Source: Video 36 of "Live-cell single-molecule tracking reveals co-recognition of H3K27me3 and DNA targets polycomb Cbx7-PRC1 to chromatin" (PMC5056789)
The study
The authors track single HaloTag-labelled Cbx proteins in living mouse embryonic stem (mES) cells, comparing family members, mutant cell lines and altered versions of Cbx7, to ask what brings these proteins to chromatin.

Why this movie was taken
It is one of the Cbx7 variants. Wild-type (PGK12.1) mES cells stably express HaloTag-Cbx7△CD-ATL, which lacks amino acids 1–83, including the chromodomain (CD) and the neighbouring AT-hook-like (ATL) motif. Expression is at basal level, without doxycycline. The HaloTag carries the fluorescent dye JF549, shown here in green; spots are individual labelled molecules. Single panel, inclined (HILO) illumination, 100× objective with 2.5× extra magnification. Exposures are 30 ms with no dark interval; the printed clock runs from 0 to 14970 ms over 500 frames. Scale bar 2 µm. The series was used to measure diffusion ("fractional studies"), not residence time.

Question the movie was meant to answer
How do single molecules of Cbx7 lacking both regions move in these cells, and what share are stationary or mobile?

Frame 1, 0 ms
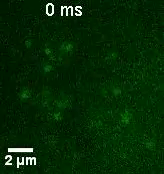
Cbx7 is a chromatin-targeting subunit of Polycomb repressive complex 1 (PRC1), which helps keep developmental genes silent in embryonic stem cells. From other work, its chromodomain recognises H3K27me3, the mark laid down by PRC2, the adjacent ATL motif contacts DNA, and its C-terminal Cbox binds Ring1b, joining it to the rest of PRC1. The truncated protein here has lost the first two contacts but should keep the Cbox, so any remaining chromatin engagement could be indirect, through PRC1 partners in these wild-type cells, or only brief and nonspecific. Its motion tests how much binding depends on the missing regions: a chromatin-held molecule should only jiggle in place from frame to frame, while a free one can travel several hundred nanometres within a single 30 ms exposure.

At the start, roughly ten labelled molecules are detectable, sparse enough to be mostly resolved, as expected for basal expression. A few form compact spots, consistent with little movement during the exposure; others are faint, broad patches, as expected from molecules that are diffusing or out of focus. The nuclear boundary is unmarked, so nuclear location is presumed. One frame cannot separate bound from slow molecules; persistence in the following frames will.

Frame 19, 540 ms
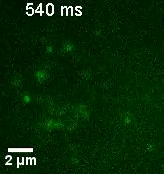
Cbx7 without its chromodomain and ATL motif splits into two kinds of behaviour: some molecules stay near one place for half a second, while others are highly mobile. About four or five, including the sharp one at the left and the neighbouring pair above it, recur at nearly the same sites, ending at most about 0.3 µm from where they started 540 ms earlier. That is slow enough to suggest attachment to chromatin, which itself jiggles. The lower-right one holds less firmly: it strays about 0.7 µm by 300 ms and is back near its site by 330 ms. Between them, diffuse patches appear and vanish at new places within 90 ms, as expected of molecules diffusing freely or leaving the thin focal layer. The 1 µm streak now visible is probably one molecule moving during the exposure, or two overlapping.

Shape in the first frame was a poor guide: one compact spot was gone by 90 ms, whereas a faint patch at the far right recurs. The missing regions are therefore not strictly required for brief retention, possibly through Cbox–Ring1b or nonspecific contacts. Fast molecules blur and are undercounted by eye, so these numbers are not the bound fraction.

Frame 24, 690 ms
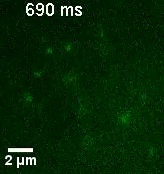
Truncated Cbx7 keeps its two kinds of behaviour, and following every exposure shows some molecules held while others only pause. The sharp molecule at the left wanders back and forth within about 0.3 µm, and the neighbouring pair above it barely moves, as expected of proteins riding on locally jiggling chromatin. The dimmer member of that pair nearly vanishes at 660 ms and returns at the same site, so a one-frame loss need not mean unbinding; blinking or a small axial movement could explain it.

The molecule between them was already near this site in every exposure from 300 ms, mostly dim, and brightens at 540 ms. It holds until 600 ms, when a roughly 2 µm smear crosses it, is lost in diffuse signal at 630–660 ms, and a faint spot about 0.25 µm away at 690 ms is probably the same molecule, although a new arrival would look alike. The earlier streak was gone by 570 ms; both smears fit fast diffusion. Another molecule, left of the persistent one at lower right, seems to linger for only 60–90 ms, probably a brief nonspecific contact.

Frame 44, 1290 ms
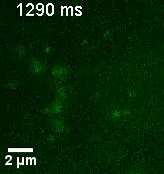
Truncated Cbx7 is now losing some of its long-held molecules while others stay attached, so its retention is real but unequal. In the neighbouring pair, the member nearer the sharp left molecule keeps its site within about 0.2 µm, by now for more than a second. Its partner is gone by 750 ms and does not return, so unbinding, bleaching or leaving focus is more likely than a blink. The sharp left molecule dims at 720–750 ms and gives way to a diffuse patch about 1 µm away; a compact molecule then stays there from 840 to 900 ms and is lost by 930 ms. That fits release and a brief recapture nearby, or a newcomer.

The faint spot of 690 ms, just below the pair, was a real hold: it stays within about 0.4 µm in every exposure since, often joined by mobile molecules. The lower-right molecule ends about 0.7 µm from its 690 ms position, but it is present in every exposure and gets there in steps of at most about 0.45 µm, so one loosely held molecule is likelier than replacement. The pair's survivor barely moves, so this is not whole-cell drift.

Mobile molecules smear transiently at 900, 1080 and 1200 ms. The broken 5 µm trail at 1290 ms is too long for typical diffusion of one nuclear protein in 30 ms, so probably several molecules contribute.

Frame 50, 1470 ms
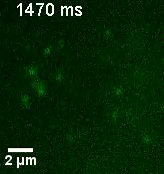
Truncated Cbx7 is cycling between capture and fast diffusion, and the broken trail at 1290 ms did contain several molecules. Its uppermost member settles within about 0.3 µm until 1440 ms, while the rest scatters: the area below is redrawn in every exposure, including a 1.6 µm smear at 1350 ms. That captured molecule is then replaced by a dimmer spot about 0.7 µm away, so it has probably let go after about 150 ms. Its neighbour to the left is not a new capture but the molecule held just below the pair's survivor since 690 ms; it looked broad at 1290 ms and still drifts only about 0.4 µm.

The pair's survivor and the lower-right molecule hold within about 0.1–0.2 µm, so the lower-right one alternates between shifting and near stillness, as a molecule on locally mobile chromatin or with loose contacts might. Just above it, another spot recurs but wanders by 0.1–0.7 µm per exposure, perhaps a slowly diffusing PRC1-sized complex or repeated brief contacts. A dim molecule near the top has also lingered since 210 ms, drifting about 0.6 µm in all. Retention without the chromodomain and ATL motif thus ranges from tens of milliseconds to over a second.

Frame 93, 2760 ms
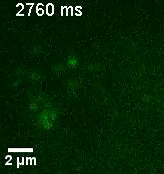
The truncated Cbx7 held at the start is now almost completely replaced, so without the chromodomain and ATL motif retention can last one to two seconds here, but then ends. The pair's survivor stays within about 0.2 µm of its site in nearly every exposure until 1920 ms and is gone by 1950 ms, a hold of about 1.9 s. The lower-right molecule, looser but continuously present, is lost after 1620 ms. The molecule just below the survivor stays close until about 1890 ms, when a second spot appears beside it; by 2100 ms the remaining one is about 0.6 µm away, and it moves on by 2340 ms, which fits loosening or replacement by another molecule. Several of the half-dozen steady molecules of the first exposures thus lasted more than a second.

Labelled molecules keep appearing at new places, so the visible pool is not exhausted, although bleaching could still have ended individual tracks. At 2760 ms, one new molecule is compact, possibly a fresh capture, while a 1.5 µm patch lower down probably combines several mobile molecules. Without the neighbouring exposures, neither can be called bound.

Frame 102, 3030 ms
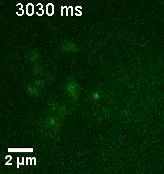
Truncated Cbx7 keeps making short contacts, and one molecule shows motion intermediate between held and free. The compact molecule at 2760 ms was indeed retained, but loosely: it creeps about 0.4 µm by 2880 ms, roughly 0.1 µm per exposure. At 2910 ms a spot of half the brightness lies about 0.5 µm farther on, and it moves another 0.4 µm by 2940 ms, so the molecule has probably let go after some 120–150 ms or been replaced. The 1.5 µm patch has dispersed by 2820 ms, as mobile molecules would.

The left-hand molecule can be followed in every exposure from 2820 to 3000 ms, shifting about 0.3–0.5 µm each time. That is too mobile for stable chromatin attachment yet slow enough to follow, suggesting a slowly diffusing complex, perhaps with Ring1b, or repeated brief contacts. A faint, broad spot near the centre holds its place from 2850 to 2940 ms, so it is more likely out of focus than fast. By 3000 ms a new compact molecule appears to the right; it moves only about 0.3 µm by 3030 ms, a possible new capture.

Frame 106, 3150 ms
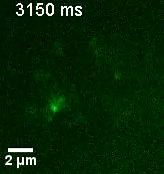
Truncated Cbx7 is still making contacts that mostly end within two or three exposures. The possible capture at 3000 ms was brief: by 3030 ms it was still compact, but at 3060 ms its site is empty, with only a diffuse patch about 0.8 µm away. At the left, a diffuse patch gives way to a compact molecule at 3060 ms, which moves only about 0.1 µm by 3090 ms and is lost by 3120 ms, so it was held for roughly 60 ms.

To its right, another compact molecule shifts about 0.25 µm and gains a 1 µm tail at 3090 ms. By 3120 ms that area is diffuse, and at 3150 ms a bright spot with a similar tail lies about 0.7 µm from the earlier one. Each comet shape could be one molecule that moved and paused within a single exposure, or a held molecule overlapped by a mobile one, which the extra brightness favours. Release and recapture nearby is possible, but so is a new arrival. One contact outlasts these: just below the comet, at lower left, a dimmer signal recurs within about 0.5 µm in every exposure from 3000 to 3150 ms.

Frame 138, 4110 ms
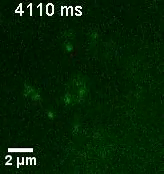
Truncated Cbx7 is again being retained for hundreds of milliseconds, so the long holds at the start were not a one-off. A molecule near the top, absent at 3660 ms and clear by 3720 ms, stays within about 0.1 µm in every exposure through 4110 ms, as expected of a new capture on chromatin lasting at least 390 ms. Its position spreads no further with time, the mark of a truly stationary molecule. Another at the right lingers near one place from 3630 ms but wanders back and forth by up to about 1 µm and is lost by 4050 ms, so it is slowly mobile rather than held.

At lower left, the dim signal of 3150 ms is present in almost every exposure through 4110 ms, within about 0.4 µm and brightening from 3390 ms. So continuous a record fits one loosely confined molecule better than successive visits to a favoured site, though an exchange within one exposure would escape notice.

The bright comet splits into two spots at 3180 ms, becomes a dim, broad patch by 3300 ms and is gone by 3480 ms, as overlapping molecules separating would. Elsewhere, positions reshuffle between exposures, showing that the mobile pool persists.

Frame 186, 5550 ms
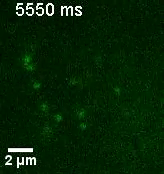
Truncated Cbx7 keeps some holds for one to two seconds while the visible pool turns over around them. The molecule near the top stays within about 0.1 µm in every exposure until 4590 ms, a hold of about 0.9 s, and its site is empty from 4620 ms. It goes at full brightness within one exposure, which fits release into fast diffusion or bleaching. The lower-left molecule lasts longer but is looser: it is seen in nearly every exposure from about 3000 to 4890 ms, wandering within about 0.5 µm. Beside it, a neighbour holds within about 0.2 µm from 4290 to 4590 ms. Both are gone by 5070 ms. One molecule thus seems fixed to chromatin, while the other is confined without being fixed.

Only about four molecules are detectable at 5070 ms, yet eight or nine are by 5550 ms. Such recovery argues against bleaching having exhausted the pool; more likely, diffusing molecules entered focus or slowed enough to be seen. The right-hand molecule stays near its place from 5160 ms, shifting only about 0.2 µm between 5310 and 5550 ms, a possible new capture; the other compact arrivals remain unclassified.

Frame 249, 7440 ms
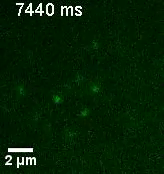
Truncated Cbx7 still mixes lasting signals with rapid turnover, and one molecule here combines the longest presence so far with slow travel. One of the compact arrivals at lower left can be followed in every exposure from 5250 to 7440 ms, at steady brightness and in steps of about 0.1 µm, never more than 0.35 µm. It alternates between resting and moving: it pauses around 5820–6060 ms, shifts about 0.8 µm by 6270 ms, rests within about 0.2 µm until 6900 ms, then moves on by 7350 ms. By 7440 ms it is about 2 µm from its 5550 ms position, now in the lower centre. Steady travel that far is more than local chromatin jiggling would give, so it may be a slow PRC1-sized complex making repeated contacts, or a molecule on unusually mobile chromatin.

Most other contacts end sooner. The upper-left pair keeps one molecule at its site until 6000 ms; the possible right-hand capture is lost after 5640 ms. Right of centre, a signal comes and goes within about 0.5 µm until 6720 ms, is absent from 6780 to 6960 ms, and is back at the same site by 7440 ms, either rebinding or chance. To its left, another molecule drifts over 1 µm from 7080 to 7440 ms. Visible molecules fall to about four at 6480 ms, then partly recover.

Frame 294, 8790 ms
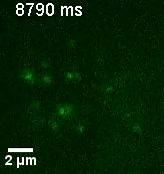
Truncated Cbx7 again combines long retention with rapid turnover, and the lower-centre molecule has now been present for about 3.5 s. It keeps its site within about 0.1 µm in every exposure until 8100 ms, then sets off in steps of 0.1–0.35 µm, shifting about 0.5 µm by 8280 ms and ending roughly 1.2 µm away at 8790 ms. Nothing suggests release or replacement: its brightness stays even, and it is never lost between exposures. This stop-and-go motion fits a loosely attached molecule or slow complex that is caught for a while and then moves on.

The right-of-centre signal is present in nearly every exposure from 7380 to 8460 ms, but it wanders by up to about 0.5 µm and then shifts a similar distance to the right. One locally confined molecule explains this more simply than repeated capture at a favoured site. Near the upper-right edge, another lingers from 7560 to 8100 ms while wandering by up to about 0.7 µm, then is lost.

At the left, a 3 µm patch at 7890 ms largely disperses by 8100 ms, probably several mobile molecules. New spots there by 8790 ms show continued replenishment; the brightest has stayed within about 0.4 µm since 8640 ms.

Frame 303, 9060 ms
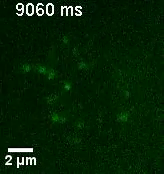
Truncated Cbx7 shows a graded range of mobility here, from nearly still to slowly wandering to free. The lowest steady molecule is the same one that drifted through the lower centre over the previous 3.5 s. It is still visible in every exposure and stays within about 0.4 µm for the full 270 ms, but dims by half from 9000 ms, as if leaving focus. The brighter molecule to its left, present since 8640 ms, creeps 0.1–0.25 µm between exposures until 9030 ms, about 0.6 µm in all; at 9060 ms a brighter spot about 0.6 µm to its left confuses the site. This fits loose attachment or a slow PRC1-sized complex.

The right-of-centre molecule tightens and stays within about 0.2 µm from 8880 to 8970 ms, then shifts about 0.6 µm by 9000 ms and stays near there until 9030 ms, so it is slowed rather than fixed. At upper left, a broad smear at 8940 ms tightens into a compact molecule that keeps its site within about 0.1 µm from 8970 to 9030 ms, a capture of at least 60 ms. A new molecule near the centre appears at 9000 ms. Visible molecules fall to about five at 8880 ms and roughly double by 9060 ms, so the mobile pool still resupplies the focal layer.

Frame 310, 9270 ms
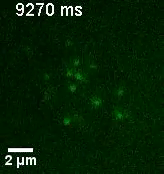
Truncated Cbx7 is being captured at several sites at once here, mostly after visible movement, just as its longest-lived visible molecule is lost. The slow lower-centre traveller fades and is last seen at 9090 ms, after about 3.8 s in view and 2 µm of net movement; its gradual dimming suggests leaving focus, though bleaching or release is possible.

The clearest capture is right of centre: a patch about 1.3 µm wide at 9180 ms tightens by 9210 ms into a molecule that stays within about 0.1 µm through 9270 ms. The remaining lower-centre pair rearranges until 9120 ms, then one molecule settles within about 0.2 µm from 9210 ms. The upper-left trio breaks up; a likely remnant slows by 9180 ms, then dims.

The central molecule stays within about 0.4 µm in every exposure from 9000 ms, creeping slowly. The lower-right one wanders 0.1–0.4 µm between views, then 0.65 µm in the last 30 ms, fitting loose or repeated contacts. The topmost is missing at 9180 ms but recurs faintly at nearly the same site, consistent with blinking or axial movement. Three molecules now cluster above the central one, but two exposures are too few to call them bound or to infer a PRC1-rich domain.

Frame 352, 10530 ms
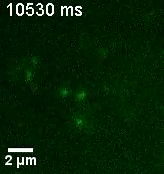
Truncated Cbx7 narrows from many short captures to a few persistent sites, mostly in the centre of the field, so long holds without the chromodomain and ATL motif keep recurring. One molecule just right of the earlier central one is there in every exposure from 9630 ms, settling within about 0.2 µm from 9930 to 10530 ms. It may be the central molecule itself, which crept toward this place until 9600 ms, but crowding prevents certainty. Another, about 2 µm below it, recurs within about 0.4 µm from 9390 ms in most exposures, jittering more than the first, so it looks confined rather than fixed. The firmest hold is to the right of that one: a molecule stays within about 0.1 µm in every exposure from 9600 to 10050 ms, then vanishes within 30 ms, as expected of chromatin attachment ended by release or bleaching.

Other captures end sooner: the lower-centre molecule slides about 1.1 µm by 9450 ms, pauses there until 9510 ms, then is lost, and the right-of-centre one shifts about 0.6 µm by 9690 ms, then is lost. The upper cluster breaks up by 9690 ms, which weakens the idea of a lasting PRC1-rich domain. A broad patch at 9900 ms probably reflects mobile molecules. Visible molecules fall from about ten to six, through turnover, defocus or bleaching.

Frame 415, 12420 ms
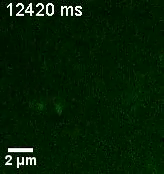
Truncated Cbx7 gives its longest tightly fixed hold so far while the visible pool around it thins out. The molecule just right of centre, present since 9630 ms, stays within about 0.2 µm in nearly every exposure until 12360 ms and is gone by 12390 ms, about 2.7 s in all. Unlike the earlier 3.8 s traveller it hardly moves, as expected of attachment to chromatin without the chromodomain and ATL motif, perhaps through Cbox–Ring1b. Its dimming to less than half by about 11160 ms could reflect axial movement or loss of an overlapping molecule. Rebinding at the same spot would have to occur almost without a gap.

The molecule 2 µm below is barely detectable by 10800 ms and then lost. Near the top, another keeps the same site from 11790 to 12390 ms, fluctuating in brightness, and is dark at 12420 ms. Broad patches at 11460 and 11790 ms fit mobile or defocused molecules. Visible molecules fall from about six to two, with only partial recovery between, so bleaching now probably contributes. Of the final pair, the left member has already kept its site within about 0.1 µm since 12180 ms, a hold in progress; the right one appears only at 12390 ms and shifts about 0.3 µm.

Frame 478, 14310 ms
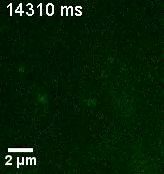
Truncated Cbx7 still makes holds of about a second even as few visible molecules remain, so sparse signal does not mean retention has stopped. The left member of the 12420 ms pair stays within about 0.3 µm in every exposure through 13230 ms, a hold of about 1.05 s since 12180 ms. The molecule near the top, dark at 12420–12450 ms, is back at exactly the same site by 12480 ms and stays there until 13230 ms with a few dim exposures, so blinking or axial movement, not unbinding, explains its gaps. The right member drifts past and below the left one and fades by about 12660 ms, as a slow diffuser would.

At 13260 ms both held molecules and a compact newcomer disappear together while the background is unchanged. Simultaneous unbinding is unlikely; a small focus shift, or bleaching coinciding by chance, would fit better. Signal returns near the old pair by 13380 ms and is broad and dim at 13680 ms. Almost nothing is detectable at 13980 ms, yet about three molecules appear by 14310 ms, one about 0.4 µm from the left member's last position. Bleaching has probably thinned the pool, but mobile molecules still resupply it; these arrivals cannot yet be called bound.

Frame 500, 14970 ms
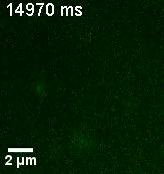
Truncated Cbx7 ends the movie in turnover, with only pauses of two or three exposures and no long hold. None of the 14310 ms arrivals is confirmed as bound: by 14430 ms the nearest spot to the brightest one is about 1.1 µm away. Later molecules slow rather than stop. At the left, one stays traceable from 14520 to 14610 ms in steps of 0.3–0.7 µm. Farther right, another keeps its place within about 0.1 µm at 14730–14760 ms, then a spot about 0.5 µm away does the same at 14790–14820 ms, which fits one slow complex caught briefly twice, or two molecules in turn. By 14850 ms the only compact spot is about 1.2 µm from it. The dim, broad patches at 14970 ms fit mobile or defocused molecules.

With only one to three molecules visible, probably partly through bleaching, this does not show that long retention has ceased. Overall, losing the chromodomain and ATL motif leaves mostly brief visible contacts, occasional fixed holds of about one to three seconds, and long-lived molecules that wander slowly. The stationary share needs trajectory analysis and comparison with intact Cbx7.

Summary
Cbx7 lacking its chromodomain and ATL motif mostly makes brief contacts, but a minority of molecules linger for one to four seconds, more often loosely than rigidly. It has lost its known H3K27me3- and DNA-binding regions but should keep the Cbox that joins it to Ring1b and PRC1. At 0 ms about ten molecules were visible; by 540 ms four or five recurred near the same sites while diffuse signal reshuffled around them. One member of the initial pair stayed about 1.9 s, whereas most contacts near 3000–3150 ms lasted 60–120 ms. Fixed holds recurred: about 0.9 s near the top (3690–4590 ms), about 0.5 s (9570–10050 ms), about 2.7 s just right of centre (9630–12360 ms) and about 1 s at the left (12180–13230 ms). The longest-lived molecule, in the lower centre from 5250 to 9090 ms, travelled about 2 µm in small steps. Between 9180 and 9270 ms, a diffuse patch tightened into a steady spot, consistent with capture. Mobile molecules replenished the focal layer throughout, but from about 12 s few remained visible, probably partly through bleaching. At 14970 ms only dim, broad patches remained.

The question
Partly answered. Truncated Cbx7 has mobile molecules, a few that stay fixed, and many with intermediate motion. Nine molecules could be followed for nearly a second or longer, almost exposure by exposure. Only about three stayed as still as histone H2A in its companion movie, where long-followed molecules spread by about 0.02 µm² over 600 ms; the other six here spread by 0.07–0.44 µm². With the same linking rules in one cell each, molecules followed for at least 1 s account for about 14% of visible spots here, 36% for intact Cbx7 and 73% for H2A. Deletion therefore seems to reduce stable retention without abolishing it. These figures are not bound fractions: fast molecules blur and are undercounted, nuclear boundaries are unmarked, bleaching thins the pool, and each movie is one cell. From fitted trajectories of many cells, other work puts intact Cbx7 at roughly 40% bound, 40% confined and 20% free (PMC5970213), while a separate study with endogenous tagging found 18% bound (PMC7873255).

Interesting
1. The lower-centre molecule stayed visible for 3.8 s yet moved about 2 µm, with spread growing roughly in proportion to time (about 0.16 µm² in 300 ms, 1.0 µm² in 1.2 s), while molecules tracked at the same time did not share their movements. It may be a slow PRC1-sized complex or a loosely attached molecule. Confidence is high for the slow motion, low for its cause. Test: compare Cbox deletion or Ring1a/Ring1b loss, and track chromatin alongside.

2. A fixed hold and a loose, confined one coexisted: from 3690 to 4590 ms the near-top molecule stayed within about 0.1 µm, while the lower-left one wandered within about 0.5 µm. This suggests more than one retention mode, perhaps Cbox-mediated versus nonspecific. Confidence is moderate that the modes differ, low for their causes. Test: time-lapse imaging with dark intervals and bleaching correction, with and without the Cbox.

3. No site is clearly favoured. A site right of centre was occupied at 0, 1470, 5550 and 9270 ms, which could suggest a PRC1-rich site, but its six separate visits equal the typical number for places across the imaged region. Confidence is moderate, since this is one short movie. Test: map rebinding against randomised positions, with Ring1b labelled in a second channel.

